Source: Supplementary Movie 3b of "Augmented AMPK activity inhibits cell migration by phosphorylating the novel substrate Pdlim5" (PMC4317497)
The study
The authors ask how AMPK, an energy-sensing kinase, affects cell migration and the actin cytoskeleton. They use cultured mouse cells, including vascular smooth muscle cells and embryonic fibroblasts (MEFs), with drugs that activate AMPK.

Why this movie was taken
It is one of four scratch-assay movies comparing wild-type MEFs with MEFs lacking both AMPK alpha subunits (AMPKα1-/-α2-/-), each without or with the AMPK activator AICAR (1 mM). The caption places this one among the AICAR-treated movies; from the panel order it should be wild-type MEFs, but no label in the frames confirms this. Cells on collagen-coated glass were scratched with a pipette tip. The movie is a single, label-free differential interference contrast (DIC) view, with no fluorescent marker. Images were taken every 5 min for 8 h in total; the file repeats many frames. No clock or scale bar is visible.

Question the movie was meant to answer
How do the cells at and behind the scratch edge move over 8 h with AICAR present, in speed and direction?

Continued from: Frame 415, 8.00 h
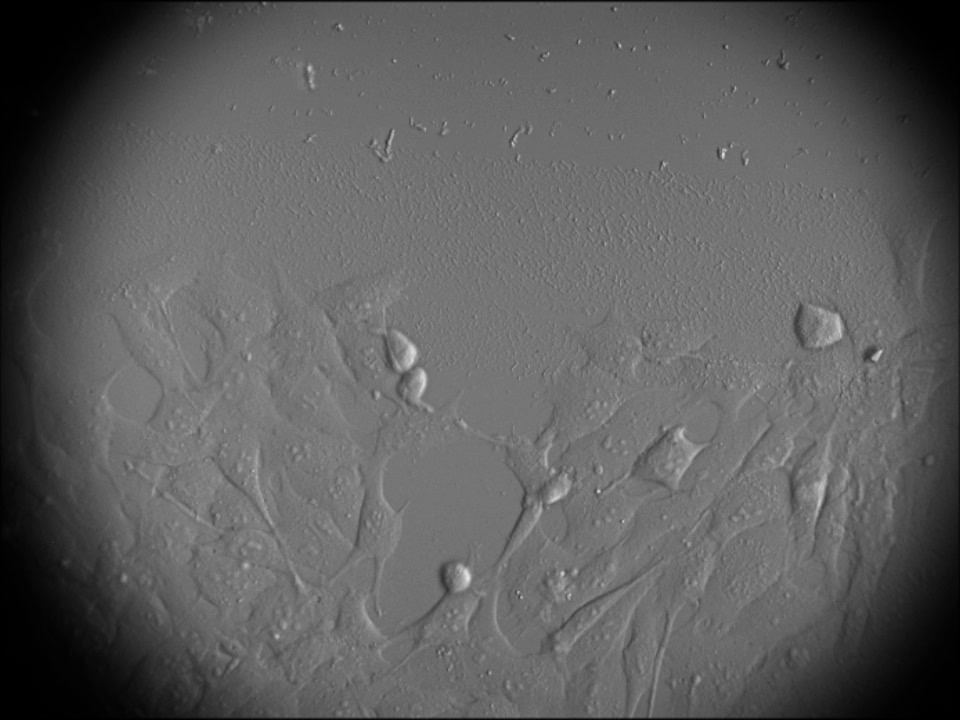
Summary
Scratching frees a fibroblast sheet's edge. Cells there probably use actin growth to protrude, integrins to grip collagen and myosin II to pull forward, while followers take up the space behind them. Edge cells protruded by 0.23 h but advanced little until about 1.1 h. A left leader then extended a narrow column (mainly after 1.6 h), and followers converged on it by 3.17 h. From about 4 to 5.6 h the front slowed while cells ruffled, contracted and reshaped contacts.

The flanks gained more ground by 6.43 h, while the thin central arc gave way at about 6 h and opened the sheet. About fourteen cells divided, clearly or probably, between 0.9 and 8.00 h. Most daughters respread within about half an hour, though one took about an hour. By 8.00 h the scratch remained open, with the front roughly one to two cell lengths beyond its start: slow and uneven, but lasting.

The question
With AICAR, the cells moved gapward, but slowly. The front advanced by about a quarter of the field's height (left and right flanks alike), while debris on the glass hardly shifted. About 70 to 75% of each flank's gain came by 4 h; the centre lagged until after 6 h. Individual protrusions often reversed, and cells behind the edge also moved sideways or contracted in place, so direction was reliable for the group rather than for single cells.

In the matched movies, untreated wild-type cells advanced by half the field's height by 6 h, about three times as far as here, and had filled nearly the whole field by 8 h. AMPK-null cells advanced by about 38% of the field's height without AICAR and about a third with it. AICAR thus goes with a large slowing in wild-type cells and a small one without AMPK, as expected if AMPK mediates most of the effect. In vascular smooth muscle cells, metformin likewise reduces lamellipodia and scratch closure, and fails to slow closure without AMPKα1; this is ascribed to Pdlim5 phosphorylation lowering Rac1-Arp2/3 activity (PMC8342753). Neither protein is visible here. Each condition is one field, starting density differs, genotype and drug come from the caption and panel order, and single-cell speed was not tracked. Each file holds only 73 distinct images; at 5 min apart they would span 6 h rather than 8 h, so absolute times are uncertain, but the schedule is the same in all four movies.

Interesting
1. Cells kept dividing in AICAR, although AICAR arrests leukaemia cells in G1 after 48 h (PMC1948012). The cells seen dividing may already have passed that block, or 8 h may be too short to show one. Division is clear in most cases; an effect on its rate is unknown. Counting divisions in several fields per condition, with EdU labelling and phospho-ACC to confirm AMPK activation, would test this.

2. Several cells divided from spindle, angular or oval shapes (1.95, 4.62, 6.53, 7.44, 7.59, 8.00 h). Similar divisions occur in the untreated wild-type and untreated null movies, so this shape needs neither AICAR nor AMPK. Incomplete adhesion release is a likely cause: in other cells, CDK1-driven loss of kindlin dismantles adhesions so that cells can round (PMC9106588). I am confident of the shapes and unsure of the cause. Imaging paxillin, myosin II and a chromatin marker would help.

3. Cells contracted beside the central gap as it enlarged, some of them dividing (6.43–7.88 h). Mitotic contraction might weaken the sheet, or tension from the advancing flanks might tear it. The timing is suggestive only. Blocking mitotic entry with a CDK1 inhibitor, alongside traction-force mapping, could separate these.

